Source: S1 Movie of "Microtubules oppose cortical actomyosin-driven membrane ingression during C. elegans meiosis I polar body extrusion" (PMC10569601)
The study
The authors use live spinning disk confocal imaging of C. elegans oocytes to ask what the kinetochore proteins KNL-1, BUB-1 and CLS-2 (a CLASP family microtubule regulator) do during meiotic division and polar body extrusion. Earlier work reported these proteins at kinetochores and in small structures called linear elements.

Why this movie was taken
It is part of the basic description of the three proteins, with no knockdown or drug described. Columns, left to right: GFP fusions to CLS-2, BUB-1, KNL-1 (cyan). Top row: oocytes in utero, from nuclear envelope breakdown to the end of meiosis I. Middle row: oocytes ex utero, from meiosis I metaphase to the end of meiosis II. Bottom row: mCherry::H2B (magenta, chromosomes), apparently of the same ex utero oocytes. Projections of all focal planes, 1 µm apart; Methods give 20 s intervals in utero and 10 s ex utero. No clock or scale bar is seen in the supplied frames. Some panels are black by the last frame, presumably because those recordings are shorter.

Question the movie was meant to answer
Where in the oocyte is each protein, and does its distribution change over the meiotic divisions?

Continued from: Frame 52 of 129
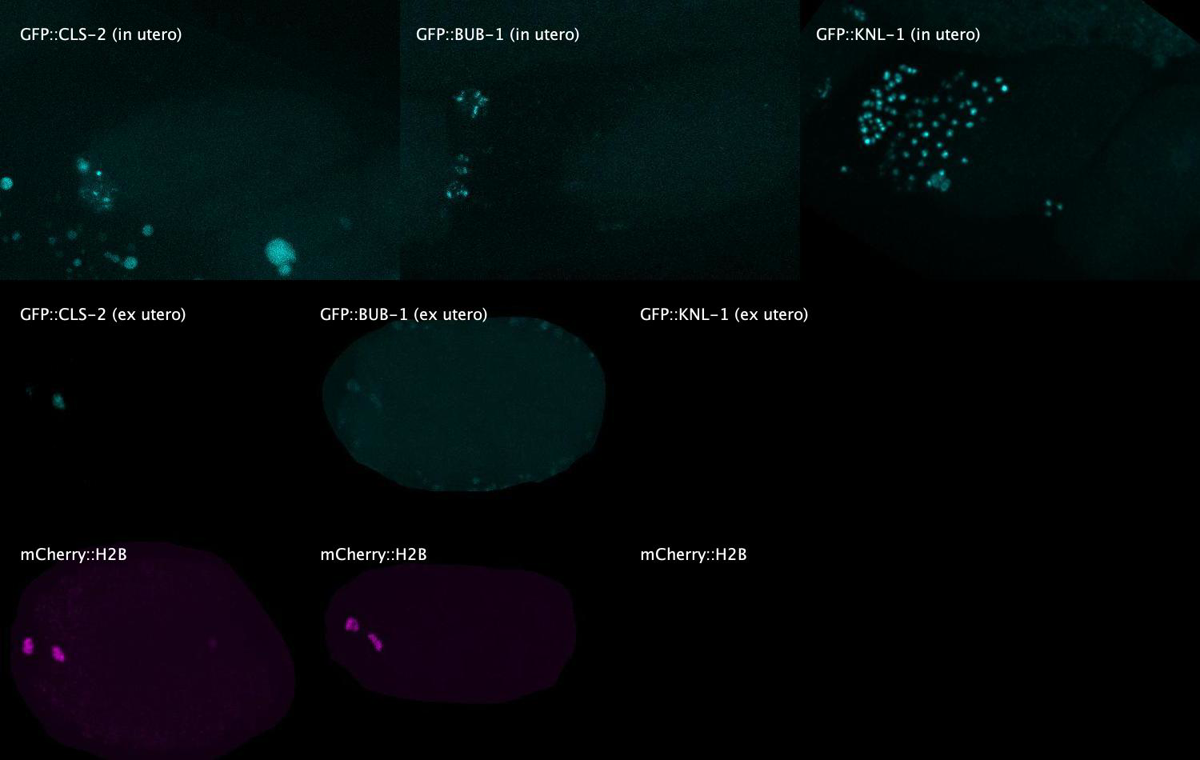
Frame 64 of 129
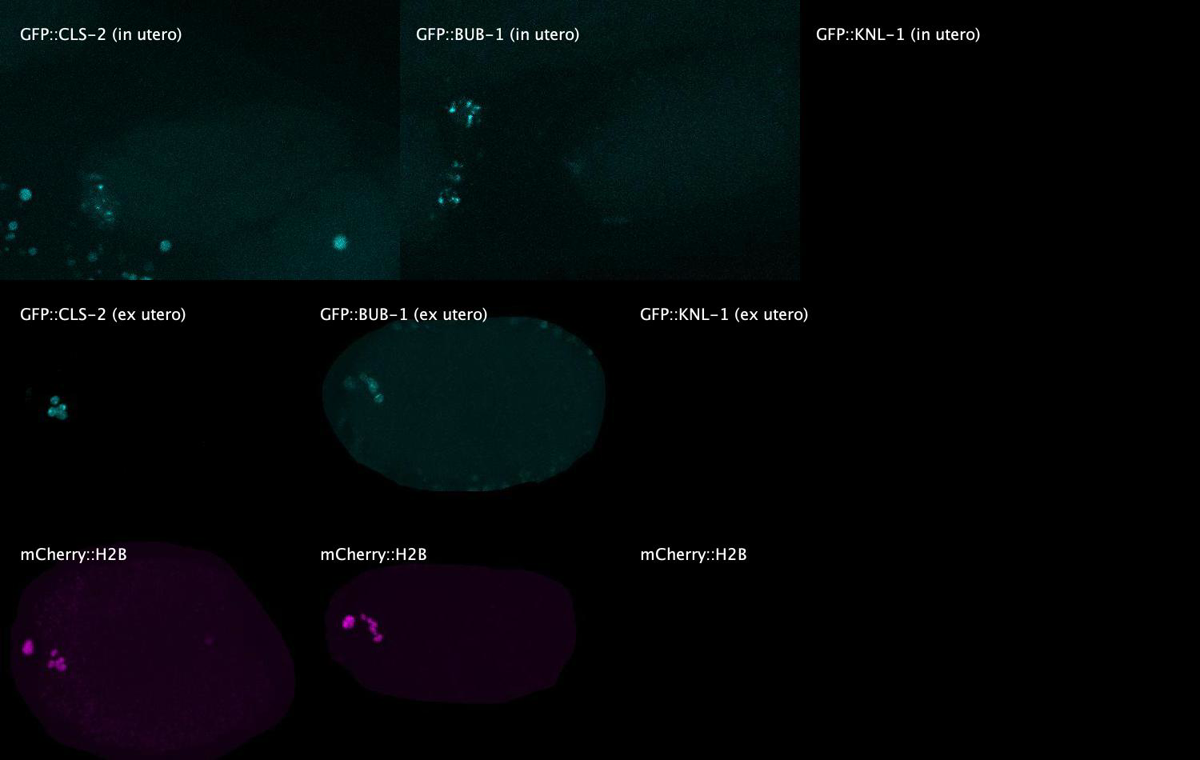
The ex utero CLS-2 and BUB-1 oocytes are rebuilding their kinetochores for meiosis II, probably as Cdk1 activity rises again. In both, the inner H2B mass loosens into separate bodies while the outer mass stays compact, as expected for first polar body chromatin. CLS-2 strengthens as discrete patches on the inner chromosomes and remains barely detectable on the outer set, so the egg-side bias has grown. BUB-1 lags, rising mainly in the later part of the interval as its chromosomes spread into an arc; the outer set only keeps a weak, nearly constant signal, so it is not reloading alongside. Both patterns resemble KNL-1's earlier return. No rods clearly reappear, so kinetochores can reassemble without visible linear elements.

In utero, KNL-1's cluster of inner chromosomes brightens further, with individual bodies distinct, until its recording ends early in this interval, before any meiosis II spindle forms. CLS-2's anaphase spot fades out, leaving the granular cluster unchanged beside it, which fits a neighbouring nucleus. A faint BUB-1 spot near the oocyte's end may be early reloading.

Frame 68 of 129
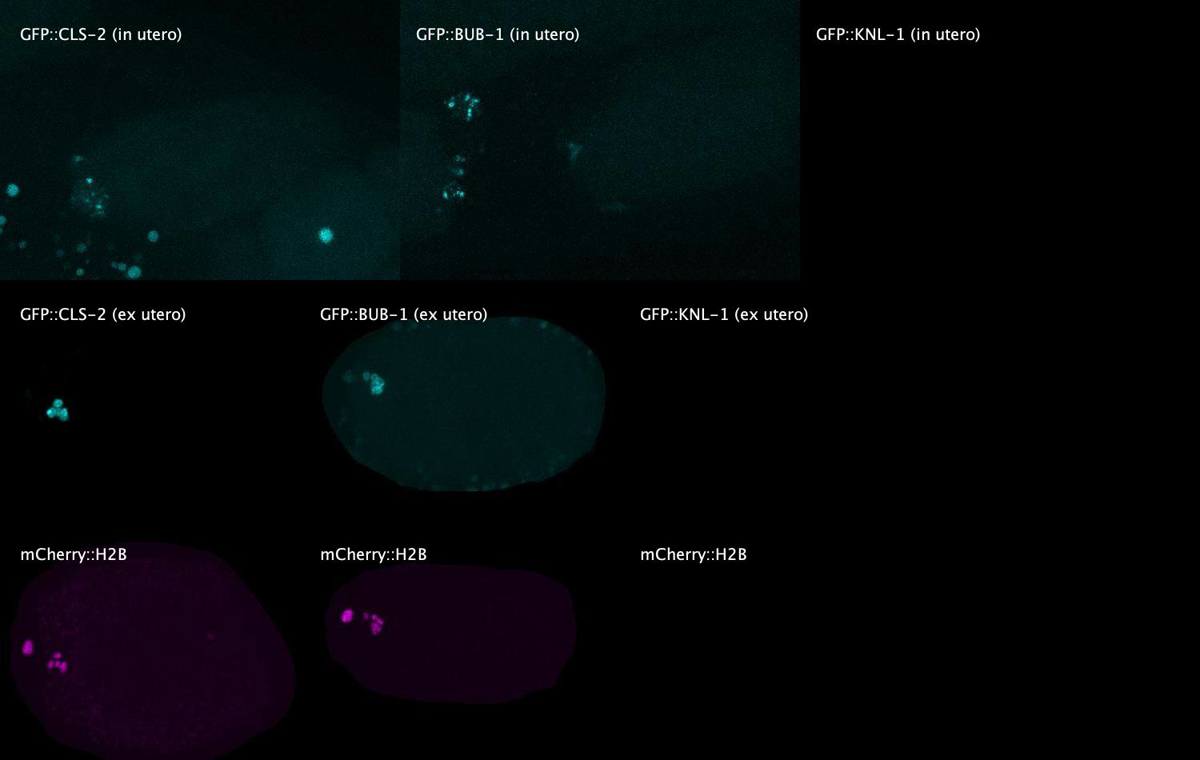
The BUB-1 oocyte ex utero is gathering its chromosomes onto the forming meiosis II spindle. Over roughly 40 s (if frames are 10 s apart), the loose arc of inner H2B bodies closes up from its inner end into a compact cluster, with one or two bodies trailing toward the polar body. BUB-1 brightens on them and outlines some as hollow units, as expected if it coats the surfaces of holocentric chromosomes. Loading and gathering therefore overlap, probably as microtubules reorganise around the chromosomes, though microtubules are not labelled here. BUB-1 on the outer set stays weak, so its egg-side bias is growing too.

CLS-2 also keeps rising on its inner chromosomes, filling out into a few lobes, while H2B there stays in separate bodies without clear alignment. No rods return in either oocyte.

In utero, BUB-1's faint spot at the oocyte's end persists and sharpens slightly, which modestly supports reloading.

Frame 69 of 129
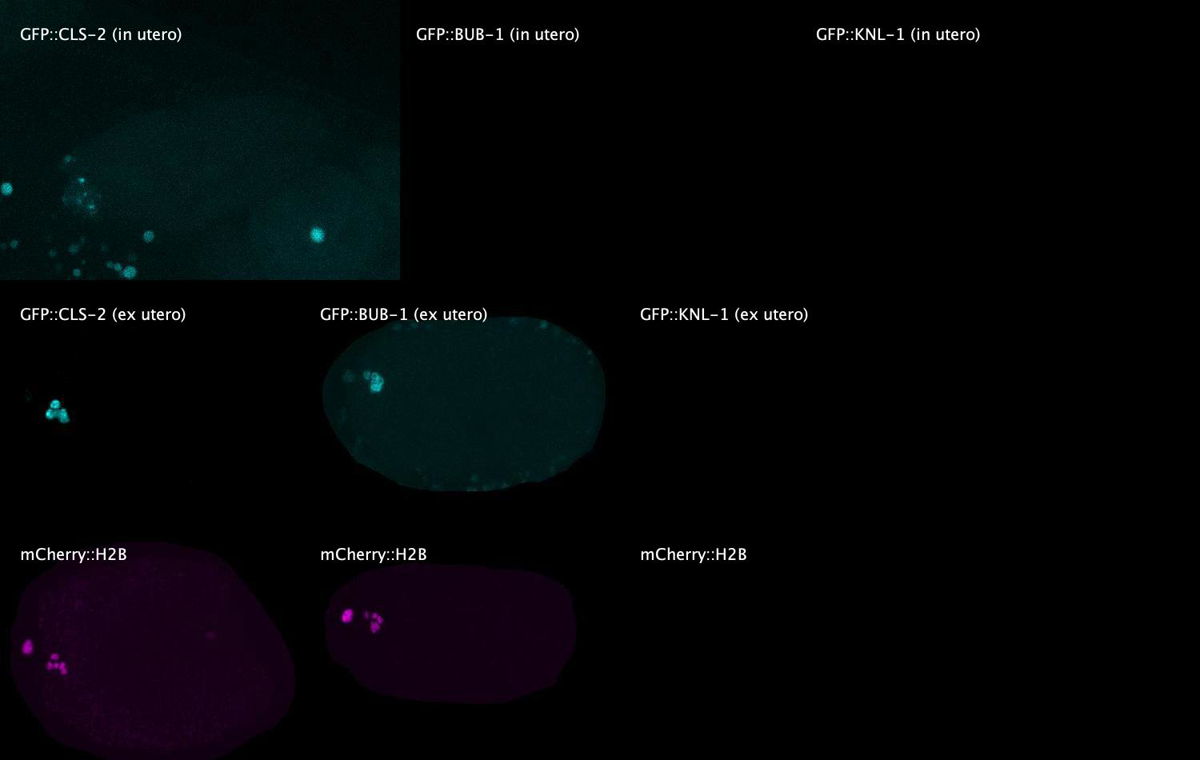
The meiosis II build-up continues with little change over this single interval. In the BUB-1 oocyte ex utero, BUB-1 still coats the gathered inner chromosomes, and the body trailing toward the polar body sits slightly closer to the main cluster in both BUB-1 and H2B. This is in line with the ongoing gathering, but too small a step to count as a new event. CLS-2 keeps its few bright lobes on inner chromosomes that are still separate and unaligned. Both outer sets stay compact and weakly loaded, and no linear elements return.

The in utero BUB-1 recording has ended, so its blank panel is not a loss of protein. The faint spot at that oocyte's end was never followed into a recognisable meiosis II spindle, so early reloading there remains unproven. In utero, CLS-2's granular cluster shifts together with the surrounding bodies, which is only tissue movement. A small, faint CLS-2 spot just beyond it, at the oocyte's chromosome end, is a better candidate for the oocyte's own chromosomes.

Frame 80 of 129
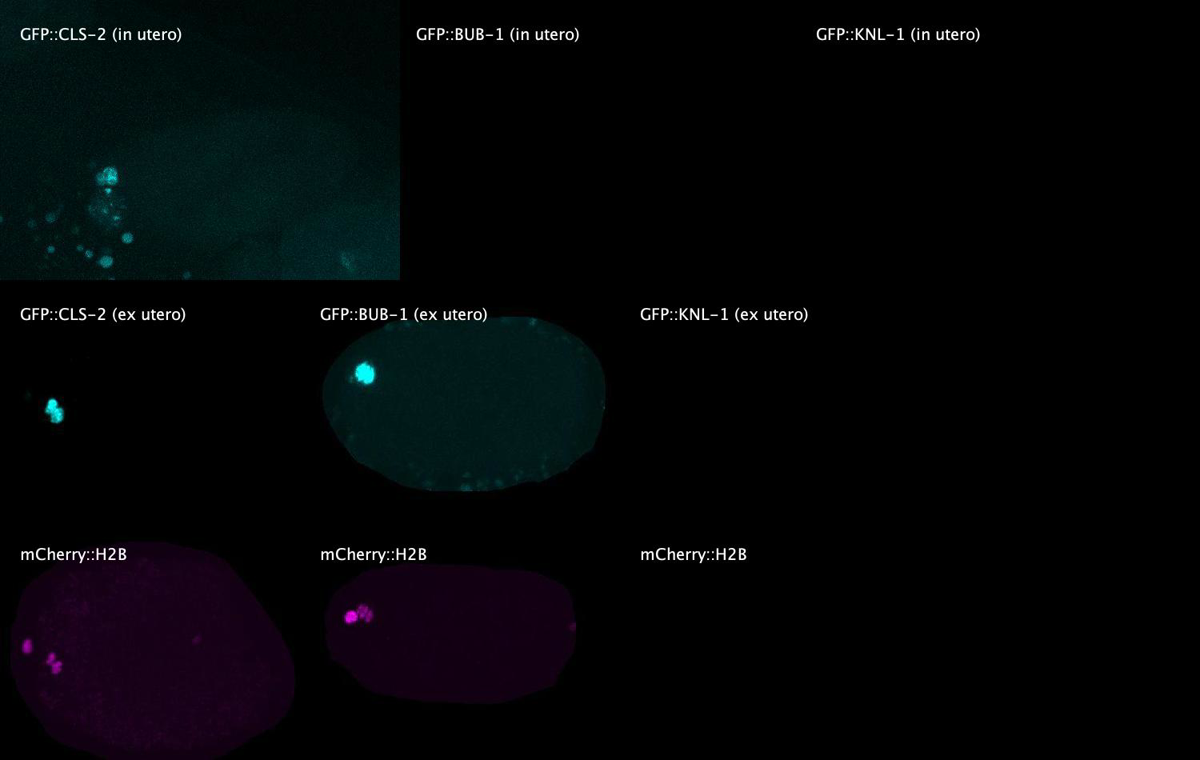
The BUB-1 oocyte ex utero has nearly finished gathering its meiosis II chromosomes. Its scattered inner bodies, including the one trailing toward the polar body, close into a rounded rosette that moves up against the first polar body chromatin. BUB-1 rises to saturation there while its cytoplasmic signal hardly changes, so it is being recruited to chromosomes or spindle. The polar body chromatin gains no comparable BUB-1, so the egg-side bias is now strong.

CLS-2's inner chromosomes ex utero pack more loosely into a short, bright group, still apart from the polar body. Neither oocyte is in anaphase II, and no rods return.

In utero, a faint CLS-2 spot beside the granular cluster brightens sharply late in the interval into several lobes, resembling the ex utero reloading. These are probably the oocyte's own meiosis II chromosomes, while the cluster stays unchanged, supporting a neighbouring nucleus.

A faint, compact H2B spot deep in the CLS-2 oocyte, away from the spindle, persists without clear CLS-2 signal and may be sperm chromatin.

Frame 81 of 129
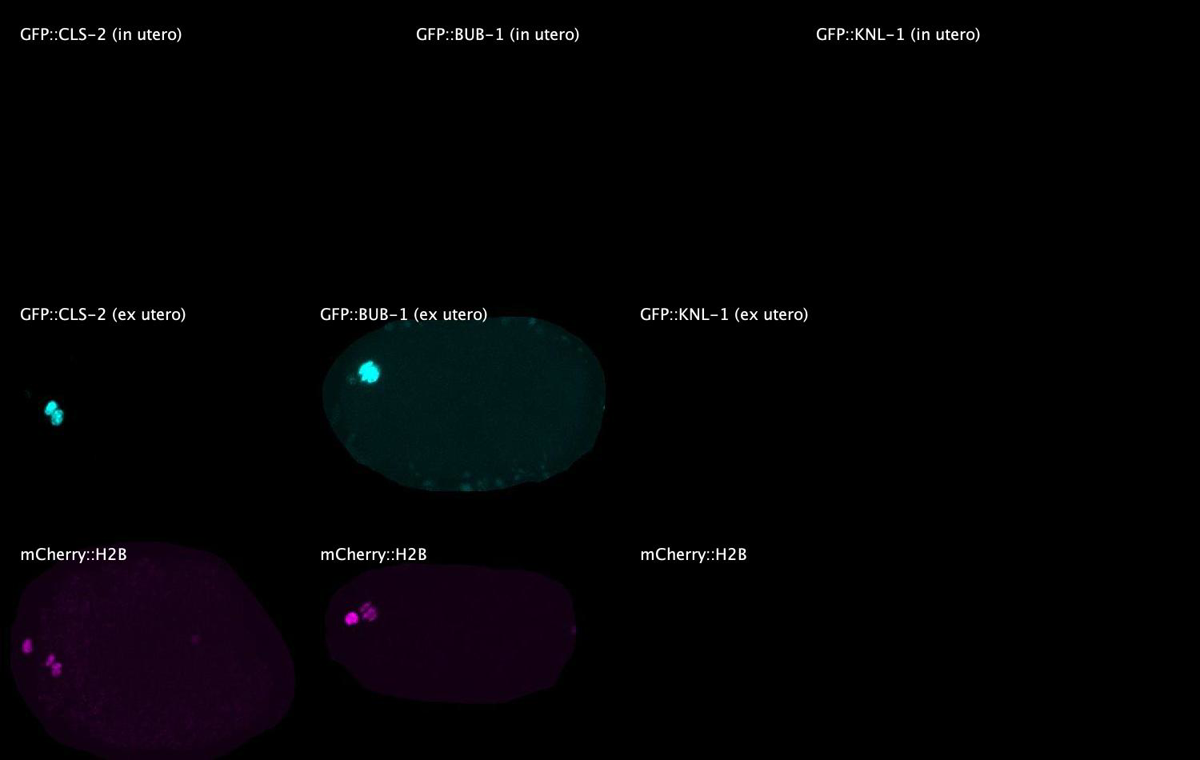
The meiosis II chromosomes keep settling onto their spindles, with little change over this single interval. In the BUB-1 oocyte ex utero, H2B shows the inner chromosomes as a slightly clearer ring of separate bodies, a little farther from the first polar body chromatin. BUB-1 stays saturated over this ring with a lobed edge, as expected for protein coating individual chromosomes. The small retreat probably reflects the spindle shifting or tilting, so "up against" the polar body was not a fixed attachment. In the other ex utero oocyte, CLS-2's two lobes are parted by a cleaner cleft, but H2B shows no matching new separation, so this is not evidence of anaphase II. Both polar body sets remain weakly loaded, and no rods return.

The in utero CLS-2 recording has ended, so its blank panel is not protein loss. Its late-brightening lobes were never followed into a recognisable meiosis II spindle, so their identity as the oocyte's reloading chromosomes remains only probable.

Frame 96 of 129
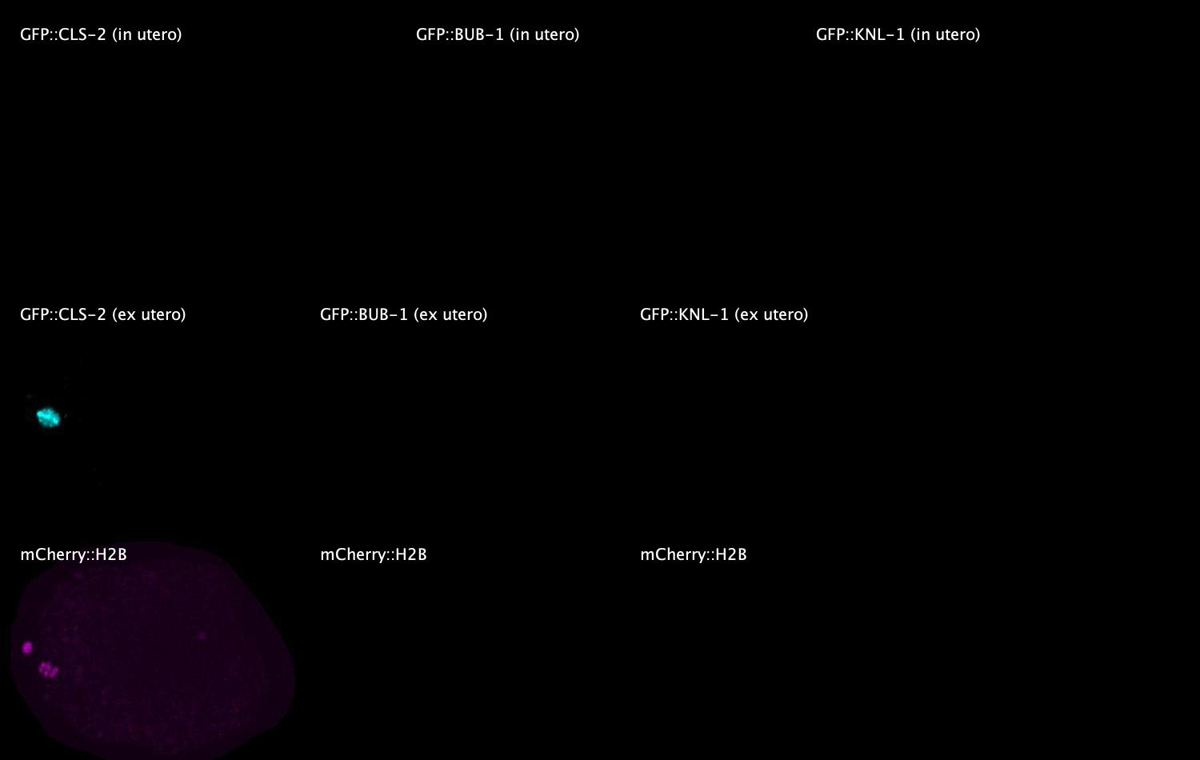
The BUB-1 oocyte ex utero has passed through anaphase II. BUB-1's saturated coat over the chromosome ring first shrinks to a compact core within a dim halo, then falls to faint patches as H2B resolves into two parallel bars, all within about a minute if frames are 10 s apart. The core resembles the pool seen between homologs in anaphase I, but seems shorter-lived. BUB-1 is then almost lost from the chromosomes while its cytoplasmic signal holds, so release, probably from falling Cdk1 activity, fits better than bleaching. The first polar body chromatin stays single. This recording has since ended.

In the CLS-2 oocyte, the inner chromosomes gather from two groups into one compact rosette. CLS-2's lobes merge into a bright oval with a stronger band through it, perhaps spindle-associated as well as chromosomal. The cleft's closure confirms it was not anaphase II; this oocyte is probably near metaphase II. No linear elements clearly return.

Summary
C. elegans oocytes segregate chromosomes twice on small, acentrosomal cortical spindles, discarding half each time. KNL-1, BUB-1 and CLS-2 begin in two pools: at chromosomes and in scattered linear elements. Assuming 10 s per frame ex utero, elements dissolve in place around anaphase I at about 1–3 min (frames 7–19). KNL-1 fades sharply at chromosomes, while CLS-2 and BUB-1 concentrate between the parting sets, then leave by about 4–6 min. KNL-1 reloads on inner chromosomes from about 4 min and drops again in anaphase II by about 8 min. CLS-2 and BUB-1 reload later; BUB-1 is lost in anaphase II at about 14–15 min (frames 85–92). CLS-2 narrows to a dotted line between chromosomes that part at about frame 105, and is gone by about 19–20 min (frame 116). The two anaphases are about 34 frames apart in the KNL-1 oocyte, but about 75 and 100 in the BUB-1 and CLS-2 oocytes, so the interval may not have been 10 s in all. In utero recordings start earlier in meiosis I; at 20 s per frame, elements vanish at about 8–12 min (BUB-1, KNL-1) or 12–16 min (CLS-2), and KNL-1 reloads from about 16 min. Cycling Cdk1 and phosphatase activity probably drives this, but neither was measured.

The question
The movie answers this largely, but not completely. All three proteins occupy chromosomes, as expected for kinetochores, and linear elements, many apparently cortical (frame 1). Distribution changes clearly: elements disappear around anaphase I, KNL-1 weakens on chromosomes, and BUB-1 and CLS-2 form a bar or block between them (frames 13–19). Proteins return mainly to egg-side chromosomes for meiosis II (KNL-1 25–41 ex utero and 47–55 in utero, CLS-2 and BUB-1 52–96), without clear elements, and all three drop again at anaphase II ex utero. Saturation, projection and absent microtubule labels leave kinetochore and spindle pools partly unresolved. One oocyte per condition is shown, and in utero recordings end before a recognisable meiosis II spindle.

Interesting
1. Kinetochores rebuild for meiosis II without clear linear elements, ex utero for all three proteins and in utero for KNL-1. Elements may need a condition unique to meiosis I, such as higher free protein or Cdk1 activity, and seem unnecessary as visible precursors. I am fairly confident of their absence, not the cause. Test: quantify soluble protein and hold Cdk1 activity high after anaphase I.

2. All three proteins load strongly on inner chromosomes but weakly on the presumed first polar body; BUB-1 there stays nearly constant while it rises many-fold on the egg's set (frames 52–73). Limited supply, missing loading signals or lack of a spindle could explain this. I am confident of the bias, less of its cause. Test: block polar body extrusion and measure loading on both sets.

3. Chromosomes keep separating after most visible CLS-2 and BUB-1 leave (frames 25–37). In the CLS-2 oocyte, separation pauses as CLS-2 departs, then nearly doubles by frame 45 with almost none visible; sets also part further after CLS-2 is gone in anaphase II (frames 116–129). Strong central CLS-2 may serve early segregation, with another mechanism later. Confidence is moderate, because display contrast could hide a faint pool and distances are projected. Test: degrade CLS-2 acutely in mid-anaphase while imaging tubulin.

